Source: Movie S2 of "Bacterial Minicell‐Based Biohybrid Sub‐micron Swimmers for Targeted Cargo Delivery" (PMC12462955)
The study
The authors purify minicells, chromosome-free, non-dividing vesicles about 400 nm across with flagella, from an E. coli MG1655 strain lacking the minCDE operon and evolved for motility. The minicells display biotin on their surface and are joined to streptavidin-coated magnetic nanoparticles to make "minicell biohybrids", which the authors test as magnetically guided drug carriers.

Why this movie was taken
It is part of the motility description of biohybrids without drug, filmed with and without a uniform magnetic field of about 26 mT from two circular permanent magnets. Microscopy is transmitted light (greyscale) on an inverted microscope with a 100x oil objective, in a microchannel. The file opens with a title card. In the field clip, the arrow marked B gives the field direction (left to right) and "26 mT" its strength. The green line is an added overlay, presumably the tracked path, not fluorescence. Playback is marked 1x; the frame interval is not stated and the last frame shows no clock. Scale bar 5 µm.

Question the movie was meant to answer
How do the biohybrids move without a field, and does a uniform field change their speed or path?

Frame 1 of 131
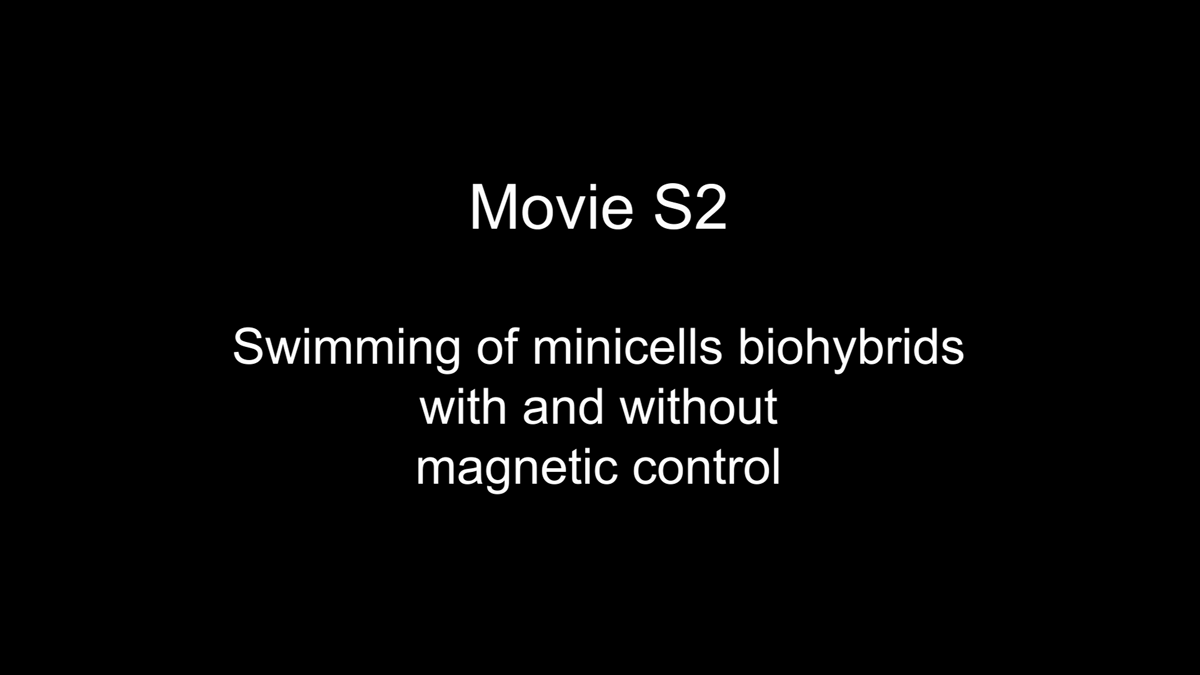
The swimmers are minicell biohybrids, each a vesicle about 400 nm across carrying flagella and coupled to magnetic nanoparticles through biotin and streptavidin. In E. coli, MinCDE normally keeps the division ring away from the poles; without it, cells also divide near a pole and pinch off minicells that lack a chromosome but inherit cytoplasm, envelope and sometimes working flagella. A minicell therefore cannot grow or divide, yet its flagellar motors can keep turning for as long as it maintains a proton motive force across its inner membrane.

So small a body is easily turned by Brownian rotation, though trailing flagella resist this, and any tumbling would add further turns. Without a field, I would expect paths to lose direction quickly. A uniform field of about 26 mT exerts torque on the attached magnetic particles but essentially no net pulling force, so it should steer the body while the flagella still supply the thrust. The clips will test whether the field straightens or orients the path, and whether speed changes.

The frame is only a title card announcing swimming with and without magnetic control. No biohybrid is visible, so motility, particle attachment and field response cannot yet be judged.

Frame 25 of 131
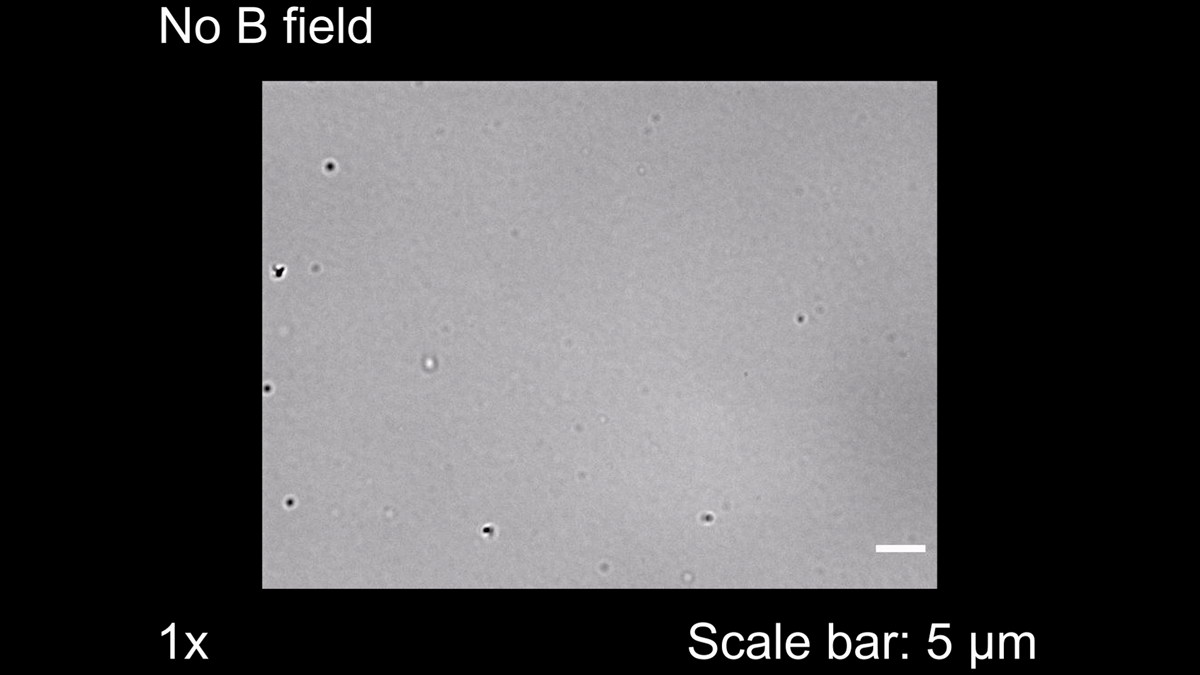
With no field applied, the biohybrids have no imposed magnetic axis, so any swimmer's heading should depend on its own flagella, collisions and Brownian rotation. A bare 400 nm sphere in water would lose its orientation in less than about a tenth of a second, so a path that stays straight longer would point to the stabilising drag of trailing flagella.

This first view of the suspension shows sparse, well-separated bodies. Most are compact spots up to about 1 µm across, blurred by diffraction; light-centred and faint ones probably lie at other depths rather than being different objects. A few are irregular and very dark, perhaps clusters, since multivalent streptavidin particles can bridge several biotinylated minicells. Free particles could look similar, and flagella are too thin to resolve here.

No path is drawn yet, and one frame cannot separate swimming from diffusion.

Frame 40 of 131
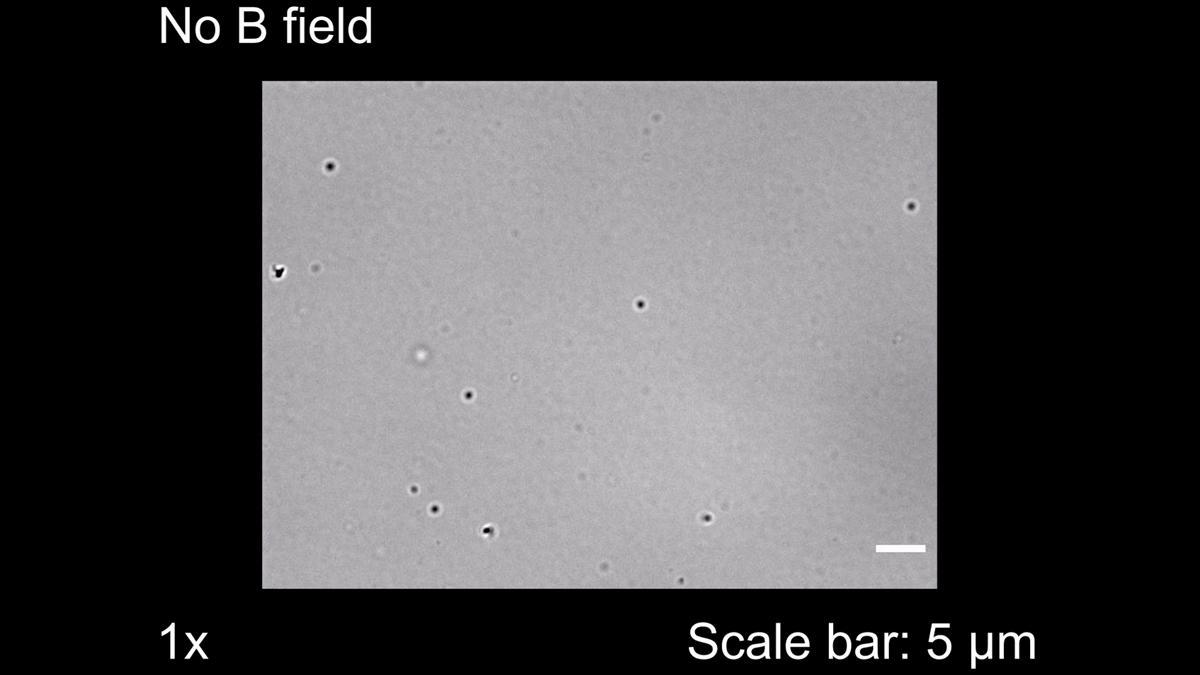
Several biohybrids are swimming under their own flagellar power without a field. Two that began near the left edge, one from below and one from the top near the right edge keep coherent headings; the fastest covers about 36 µm along an arc, averaging 2.4 µm per frame and briefly reaching 3.5. Drift cannot explain this, because they head in different directions while the dark clusters stay put, probably stuck to the glass or without working motors. My first note's expectation that headings would be lost quickly now looks too strong.

The two left-hand swimmers and the right-edge one all bend clockwise. The fastest turns through about 150°, so its arc has a radius near 14 µm, and the right-edge one turns back into view. A shared sense of turning suggests swimming near a wall, where a counter-rotating body and flagella feel opposite sideways drag. In other work this makes *E. coli* circle clockwise over glass, commonly at a radius near 10 µm (PMC13078776); here it is a guess from few tracks. A further swimmer, heading left, runs about 9 µm, backs up just over 1 µm and then resumes, perhaps a brief tumble or motor reversal.

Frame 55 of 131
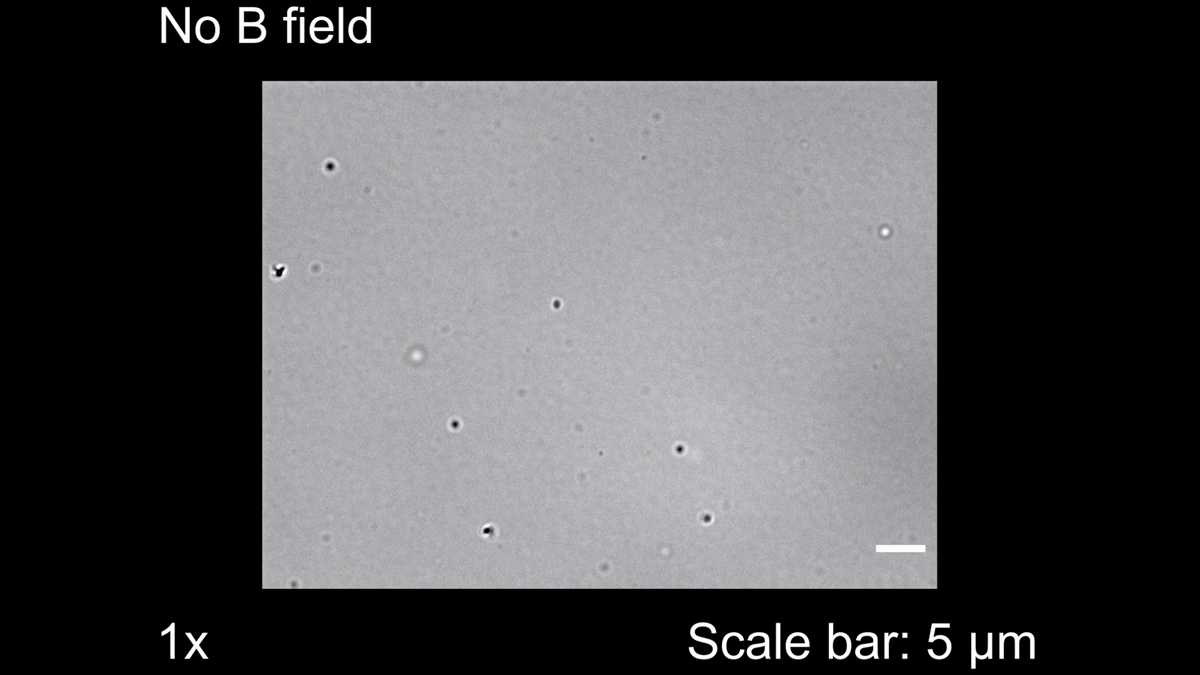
Without a field, the biohybrids keep swimming independently, but in stops and starts and in three dimensions. The central swimmer runs about 11 µm leftward along a nearly straight line, then reverses at once, backs up about 3 µm more slowly over five frames, and stops. Flagellar motors that switch rotation, disrupting the bundle, could produce this; a brief snag on the glass could too. The swimmer from below climbs about 8 µm, fades out of focus, and a dark body then returns to the same place, probably the same one, without advancing.

The swimmer that had curved up from the lower left edge crosses about 22 µm to the right at a steady 1.5 µm per frame, its centre turning from dark to light and back to dark as it passes through other depths. The one near the right edge advances only 3–4 µm while its centre turns from dark to light, so it is changing depth, and its true speed is higher than its in-plane displacement suggests. The fastest swimmer keeps bending clockwise until it leaves through the bottom edge. That fits wall circling, but the other swimmers' depth excursions and straighter paths mean it is not general.

The dark clusters stay put, and the elongated body low in the field only rocks in place, probably tethered, so bulk flow is not carrying the others.

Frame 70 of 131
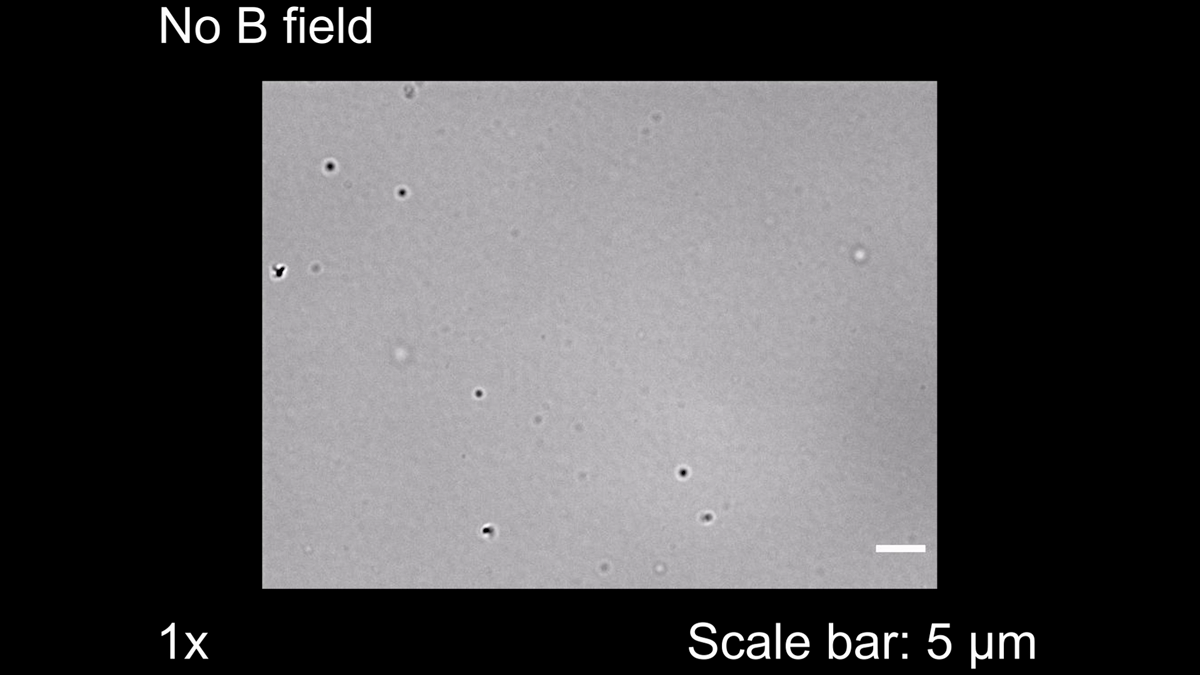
Without a field, one biohybrid regains a heading and makes a sustained run. The swimmer in the middle of the field, the same one that had just reversed and stopped, sets off again on a new course, pauses for about a frame and then holds a nearly straight diagonal, about 19 µm in all, with no reversal and little blurring. Persistence like this suggests a stable flagellar bundle and fits the idea that trailing flagella resist Brownian rotation; the stop before it suggests that thrust in one individual can fail and recover.

A second swimmer heads about 16 µm the other way and leaves through the bottom edge. The dark body now near its old place is a different one: it came into focus from a blurred, pale state beside it and wavered through focus while shifting only a few micrometres. It may be swimming largely along the optical axis, or diffusing.

Another biohybrid, left of the lower centre, wanders within about 2 µm, then runs about 3.6 µm in three frames, probably a motor pause followed by resumed thrust. At the top edge an irregular body enters and travels about 6.5 µm leftward while changing focus. The dark clusters stay fixed, so the opposing runs are not flow. Activity varies widely between individuals, perhaps reflecting differing flagella number or particle load.

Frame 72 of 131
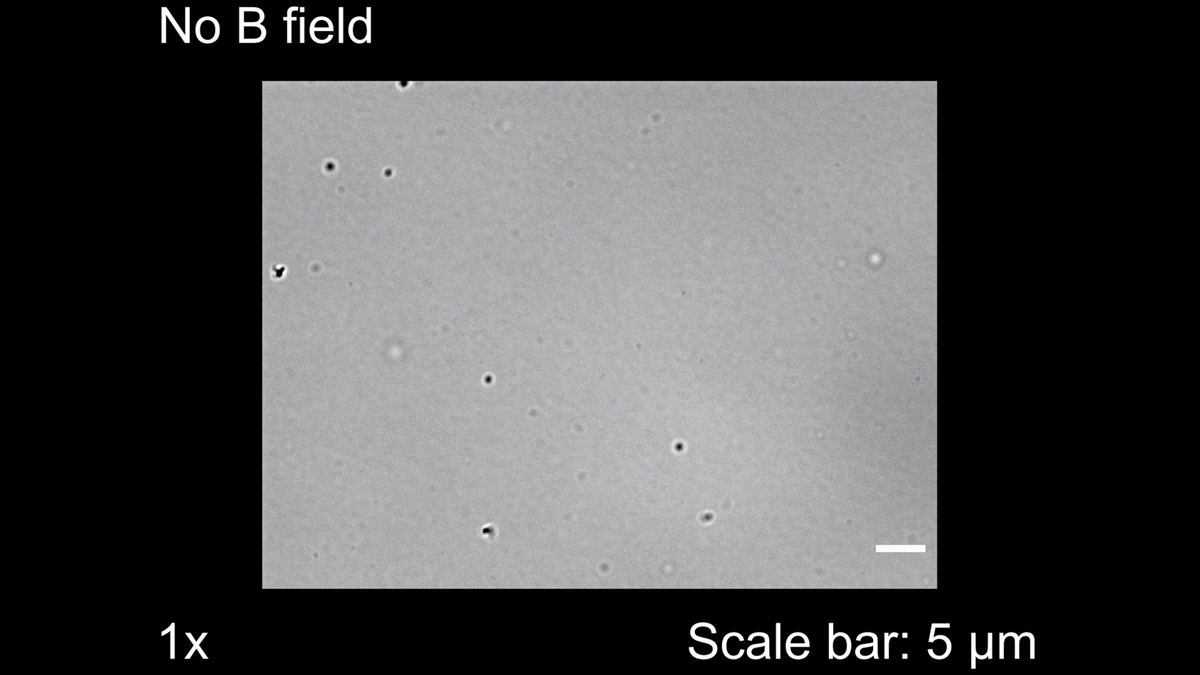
Over this brief field-free interval, the biohybrids change heading and pace from one moment to the next. The upper-left swimmer keeps its up-and-left course, advancing about 1.4 then 1.0 µm, consistent with steady flagellar thrust. The one left of centre bends from a rightward diagonal toward straight up as it slows. The dark body at lower right moves about 0.7 µm, then about 2 µm along a similar line; intermittent thrust could explain that, as could Brownian motion over so few steps.

The light-centred body on the right makes a sharp turn between two steps of 1–1.6 µm. A tumble or Brownian rotation would both fit. Three swimmers share an upward component, so weak flow is not excluded, but their differing sideways motion and uneven steps argue against it as the main cause.

The irregular dark body that had been moving leftward along the top edge now comes into focus and nearly stops, shifting only about 1 µm. Its earlier travel of several micrometres shows that not every irregular body is stuck to the glass; it may be a cluster that still has working flagella.

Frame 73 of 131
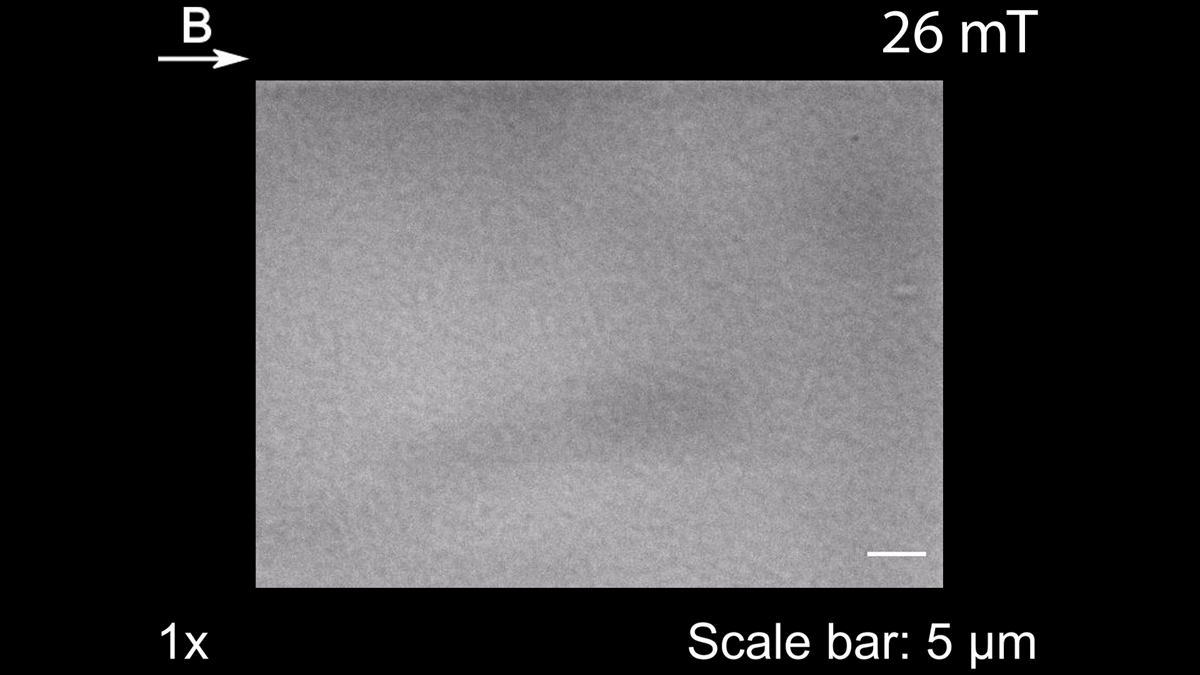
A uniform 26 mT field now gives the biohybrids a magnetic axis, pointing left to right. Its torque depends on the attached particles: a fixed moment would favour one heading, whereas superparamagnetic particles, especially in short chains, would align an axis without necessarily choosing which end leads. In either case the flagella must still supply the thrust.

This is a cut to a different, slightly more magnified view, so the disappearance of the earlier swimmers and clusters is not a response to the field. Only one faint, light body near the right edge stands out as a possible biohybrid. It is roughly 2 µm long and lies nearly parallel to the field, which could reflect magnetic alignment or a short chain, but motion blur during a fast run along that axis would look similar. A tiny dark spot above it may be debris.

With no path drawn and only one frame, neither steering nor speed can be judged.

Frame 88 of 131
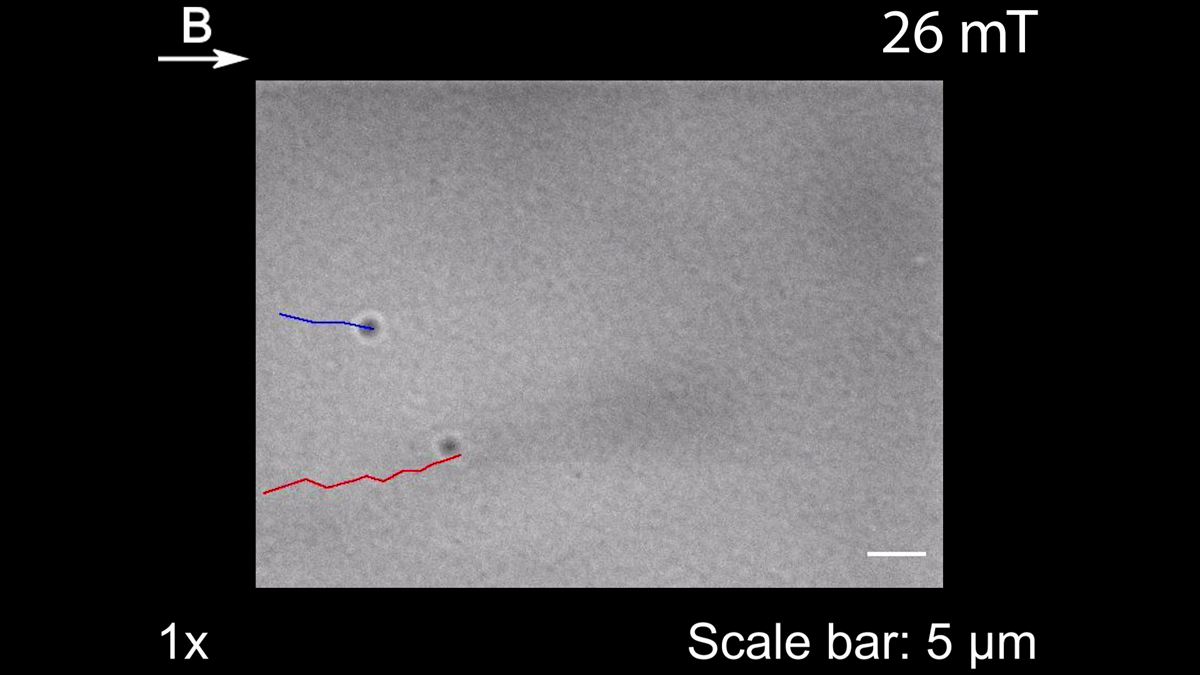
Two biohybrids now swim broadly along the field, consistent with magnetic torque holding their heading while flagella supply thrust. The lower one enters from the left edge and travels about 16 µm to the right, rising about 4 µm with small zigzags but no reversal. It covers about 2 µm per frame at first, then mostly 1–1.5 µm; it also blurs, so it is changing depth and the slowing may be partly geometric. The second advances nearly 8 µm in three frames, more than twice as far as the first in that time. Weak alignment competing with Brownian rotation and flagellar wobble could explain the roughly 10–15° deviations.

Their shared rightward direction hints at a fixed magnetic moment, but two swimmers cannot exclude axis-only alignment. Flow could contribute, yet the tiny dark spot drifts leftward and the faint body near the right edge moves only about 3 µm, mostly upward. That slow motion rules out my earlier idea that a fast run had blurred it.

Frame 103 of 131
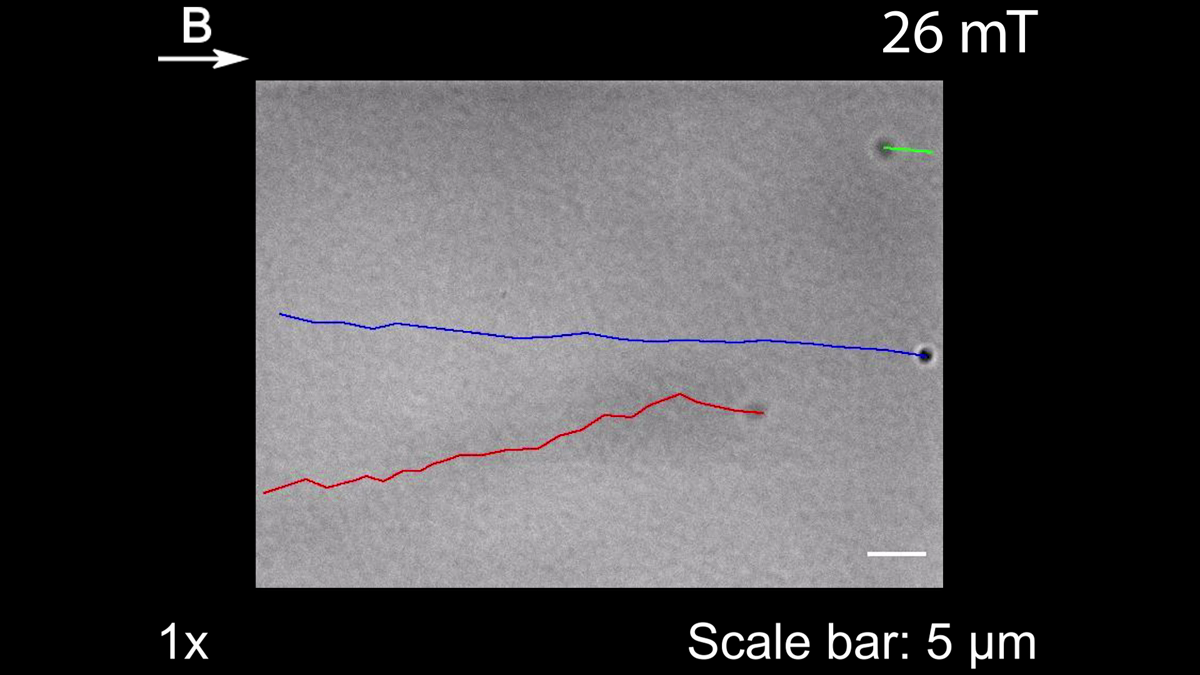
The field now appears to hold biohybrids to an axis without dictating which way they swim along it. The faster swimmer runs about 48 µm almost parallel to the field, at a fairly steady 3 µm per frame, falling only about 2 µm sideways. This suggests uninterrupted flagellar thrust while magnetic torque keeps correcting its heading.

The slower one covers about 26 µm, first climbing, then bending through roughly 25–40° to slope slightly downward. It never reverses, so Brownian turning or wobble probably competes with a weaker alignment. It also fades as it leaves focus, so its in-plane speed may be an underestimate.

A third biohybrid enters from the right edge, and its short track shows it has moved about 4 µm against the arrow. That weakens my fixed-moment hint and argues against flow; superparamagnetic particles would allow either end to lead, as would oppositely mounted fixed moments. The faster swimmer's average exceeds the 2.4 µm per frame of the fastest field-free swimmer, but that one briefly reached 3.5 µm per frame, so the ranges overlap and no effect of the field on speed is needed.

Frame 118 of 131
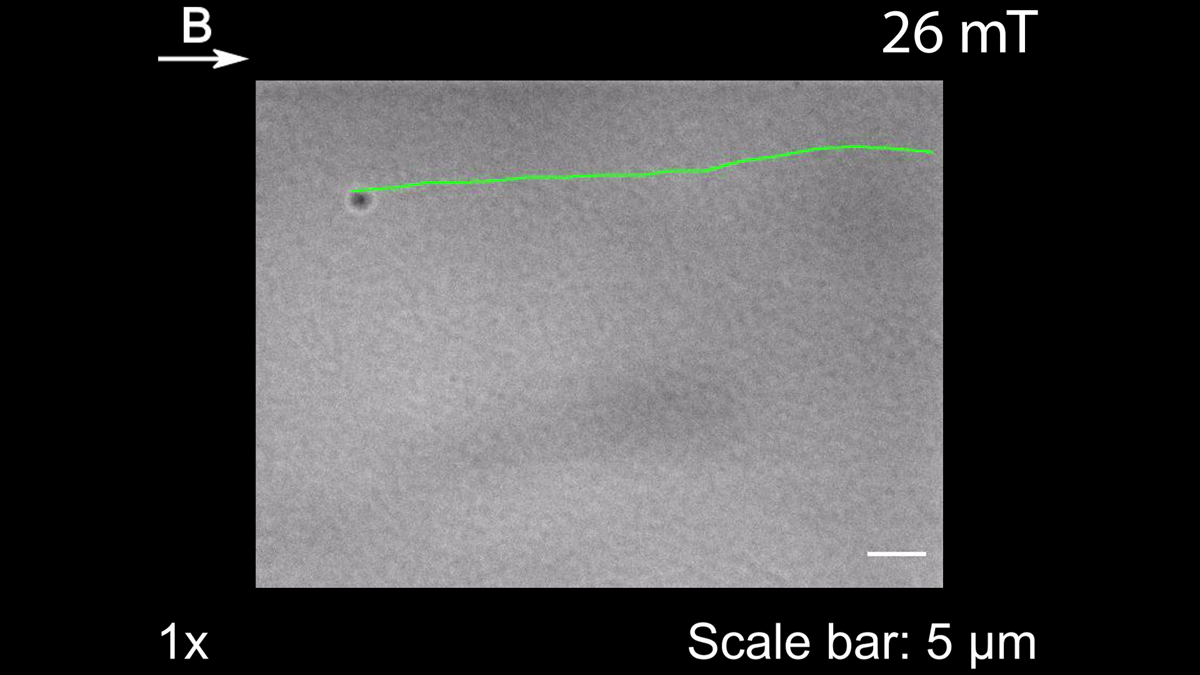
The opposing swimmer supports the idea that the field holds an axis while the flagella set the direction of travel. This third biohybrid runs about 45 µm against the arrow at a nearly constant 3 µm per frame, with no pause or reversal, which points to uninterrupted flagellar thrust. That matches the fast swimmer that left rightward, so neither bulk flow nor magnetic pulling is likely to propel them. Early on it veers roughly 10–15° off the axis, then settles to within about 5° of it, as expected if magnetic torque corrects chance turns, though it has no field-off control and a straight run also occurred without a field. It sharpens midway and then blurs slightly, so it shifts only modestly in depth.

The slower biohybrid keeps about 1.8 µm per frame and flattens almost parallel to the field before dipping and leaving on the right, faint and defocused. Its bend was therefore followed by realignment. Their differing speeds under one field probably reflect flagella number or particle load. These paths pause less than several field-free ones, but three swimmers cannot show that the field changes speed.

